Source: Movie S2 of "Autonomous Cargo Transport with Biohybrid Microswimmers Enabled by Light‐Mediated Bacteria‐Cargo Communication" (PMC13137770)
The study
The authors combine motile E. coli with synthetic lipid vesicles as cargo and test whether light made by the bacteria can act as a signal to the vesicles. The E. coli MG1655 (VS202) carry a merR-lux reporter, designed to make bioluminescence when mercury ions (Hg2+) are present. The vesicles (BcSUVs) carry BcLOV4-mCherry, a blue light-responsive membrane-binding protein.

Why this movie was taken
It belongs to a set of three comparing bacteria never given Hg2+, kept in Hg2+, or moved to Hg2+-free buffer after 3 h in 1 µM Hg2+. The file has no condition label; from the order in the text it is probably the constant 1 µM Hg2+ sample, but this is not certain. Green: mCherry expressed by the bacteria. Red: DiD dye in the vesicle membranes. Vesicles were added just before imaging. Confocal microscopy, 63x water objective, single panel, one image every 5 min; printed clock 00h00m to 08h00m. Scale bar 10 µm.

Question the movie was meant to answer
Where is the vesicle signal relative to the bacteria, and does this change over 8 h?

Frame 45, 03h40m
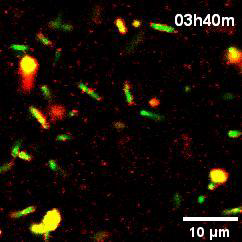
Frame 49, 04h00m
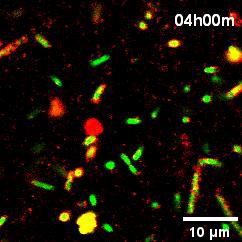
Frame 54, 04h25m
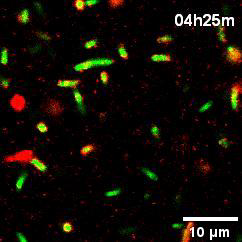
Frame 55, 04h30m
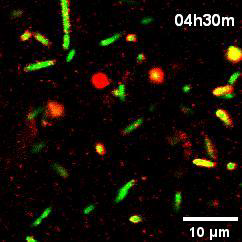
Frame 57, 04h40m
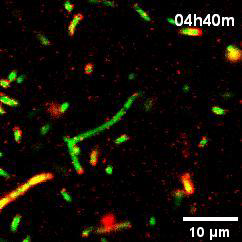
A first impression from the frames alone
Newly arriving bacteria also become barer, so bleaching of resident cells is unlikely to explain all the loss of vesicle coat. Frames: most short rods and large bodies are replaced within 5 min, so most cells scored late are newcomers. They are mostly bare or spotted by 07h15-08h00, yet DiD bodies arriving at 07h05 and 07h30 are still bright. The left-hand clump stays in place and its DiD weakens relative to its mCherry, so it gives a rough in-field measure of dye loss. Inference: two processes may be mixed, slow dye loss from fixed objects and a real fall in vesicle binding or supply among suspended cells. A fall in binding as lux output wanes (oxygen, aldehyde or reduced flavin running short) and depletion of free vesicles both fit.

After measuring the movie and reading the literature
Fewer vesicle-coated bacteria arrive late in the recording
In one mercury-treated sample, 133 of 227 bacteria newly entering view at 6-8 h were nearly bare of vesicles, against 100 of 328 at 3-5 h, so dye fading in cells that stay under the laser is not the main cause, but whether bacteria dropped their vesicles or coated bacteria left the imaged layer is undecided.

What could not be tested comes first: no light was measured in this well, no unexposed field was imaged at 8 h and no second constant-mercury movie exists. The cause is therefore inferred.

The bacteria make light when they sense mercury, and light should make vesicles stick to them. The first reader saw that even newly arrived bacteria look bare late on, and argued that fading dye in resident cells cannot be the whole story. The observation holds in this one field. Nearly every cell is a newcomer: 94% of 1319 tracks last a single frame. Nearly bare newcomers rose from 100 of 328 at 3-5 h to 133 of 227 at 6-8 h, also significant when frames rather than cells are compared. Cell outlines, mCherry and the red floor of bare cells stayed stable. The last hour shows a partial rebound in mean coat.

The change is not even dimming: a changed mix of bare and coated cells fits better in 98.5% of frame bootstraps, although the advantage shrinks when saturated cells are removed. But counts per frame narrow the meaning. Coated newcomers fell from 9.5 to 3.8 per frame, while bare ones rose only from 4.2 to 5.3, not significantly. Some cells may have dropped their vesicles; equally, coated cells may have stuck, clumped or sunk out of the imaged layer.

The reader's two-process idea is only partly supported. The fixed clump does lose red relative to mCherry (4.9 to 2.8), but it is partly saturated and may shed vesicles itself. Late residents are not shown to be barer than late newcomers. Simple exhaustion of vesicles is unlikely by estimate from the Methods, though background red falls.

The companion movies show other conditions, not repeats. Without mercury no cell is coated. After mercury removal coat is lost earlier, and the bare share then stays at about two thirds (126 of 186, then 100 of 147).

The ordinary reading is waning light. The paper plots it: luminescence under constant mercury falls by about a third after 4 h and vesicle signal from about 14-15 to about 9, and vesicles leave within minutes after blue light. Its text nevertheless calls attachment stable. Lux sensors with changing light at constant metal are known, as are BcLOV4 clusters that come apart as chemical light fades. What is left as new is small: the newcomer count and the shape of the change, in one field.

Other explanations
1. Selective loss of coated cells from the plane (sticking, clumping, sinking), about 28%. FOR: coated newcomers fall 60% per frame and bare ones rise only 28%, not significant; large yellow aggregates appear. AGAINST: Fig 5D shows a mean fall alongside light; coated cells collecting elsewhere were not seen or measured.

2. Sample-wide loss of DiD signal (oxidation, dye transfer, drift), about 13%. FOR: clump and background dim; the advantage of the mixture fit shrinks when saturated cells are dropped. AGAINST: uniform dimming fits worse in 98.5% of bootstraps; bare-cell red floor stable; late bodies still bright, though selected.

3. Bleaching of cells resident in the field as the main cause, about 5%. FOR: fixed objects dim; in the Hg-removed movie one fixed cell went 183 to about 58 with steady mCherry. AGAINST: newcomers fall, 94% of tracks last one frame. Refutation would need newcomers to be the same cells moving up and down in the lit column; not testable here.

4. Free-vesicle depletion, about 4% as simple capture. FOR: background red falls 10 to 3.6 and is flat without Hg, with different display offsets. AGAINST: about half of that fall precedes the coat loss; by estimate from Methods vesicles outnumber cells by 10^4-10^5, against a few hundred per coat. Loss to glass or aggregation is untested.

5. Oxygen, aldehyde or reduced flavin shortage is a possible reason for waning light within the best explanation; untested. The plate in Methods was shaken, and no shaking is described for the well.

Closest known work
NEAREST: PMC13137770 (source, opened). Same system; mean vesicle signal and light both fall late (Fig 5B, D). Left as new: newcomers alone show it in this one field, and the distribution shifts by fewer coated cells rather than even dimming.

PMC10793642 (opened): BcLOV4 bead clusters come apart as chemical light fades. Differs: no bacteria; on vesicles BcLOV4 stayed bound for 2 h in some conditions, which goes against automatic release when light drops.

PMC9139025 (opened), PMC9496673 (opened): metal-sensing lux E. coli light rises and falls with nutrition and metabolic activity. Differs: cadmium, population light, no cargo.

PMC3511230 (not opened, search text only): cell-to-cell heterogeneity in V. harveyi bioluminescence.
PMC5699187 (not opened, search text only): confounds of lipophilic dyes.

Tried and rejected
- First segmentation on red-or-green mixed specks with cells; replaced.
- First fixed-object coordinates were wrong and are void; redone in a check.
- Early frames (before about 25) have too few in-focus green cells for a newcomer series.
- Resident-specific extra loss: not supported in the main movie.
- Per-resident bleaching rate: too few usable main-movie tracks.
- Clump as bleach standard: saturated, may shed vesicles, varies with focus.
- Uniform dimming alone: worse fit, though by less when saturated cells are removed.
- Pure conversion of coated to bare cells with constant cell number: not supported by counts per frame.

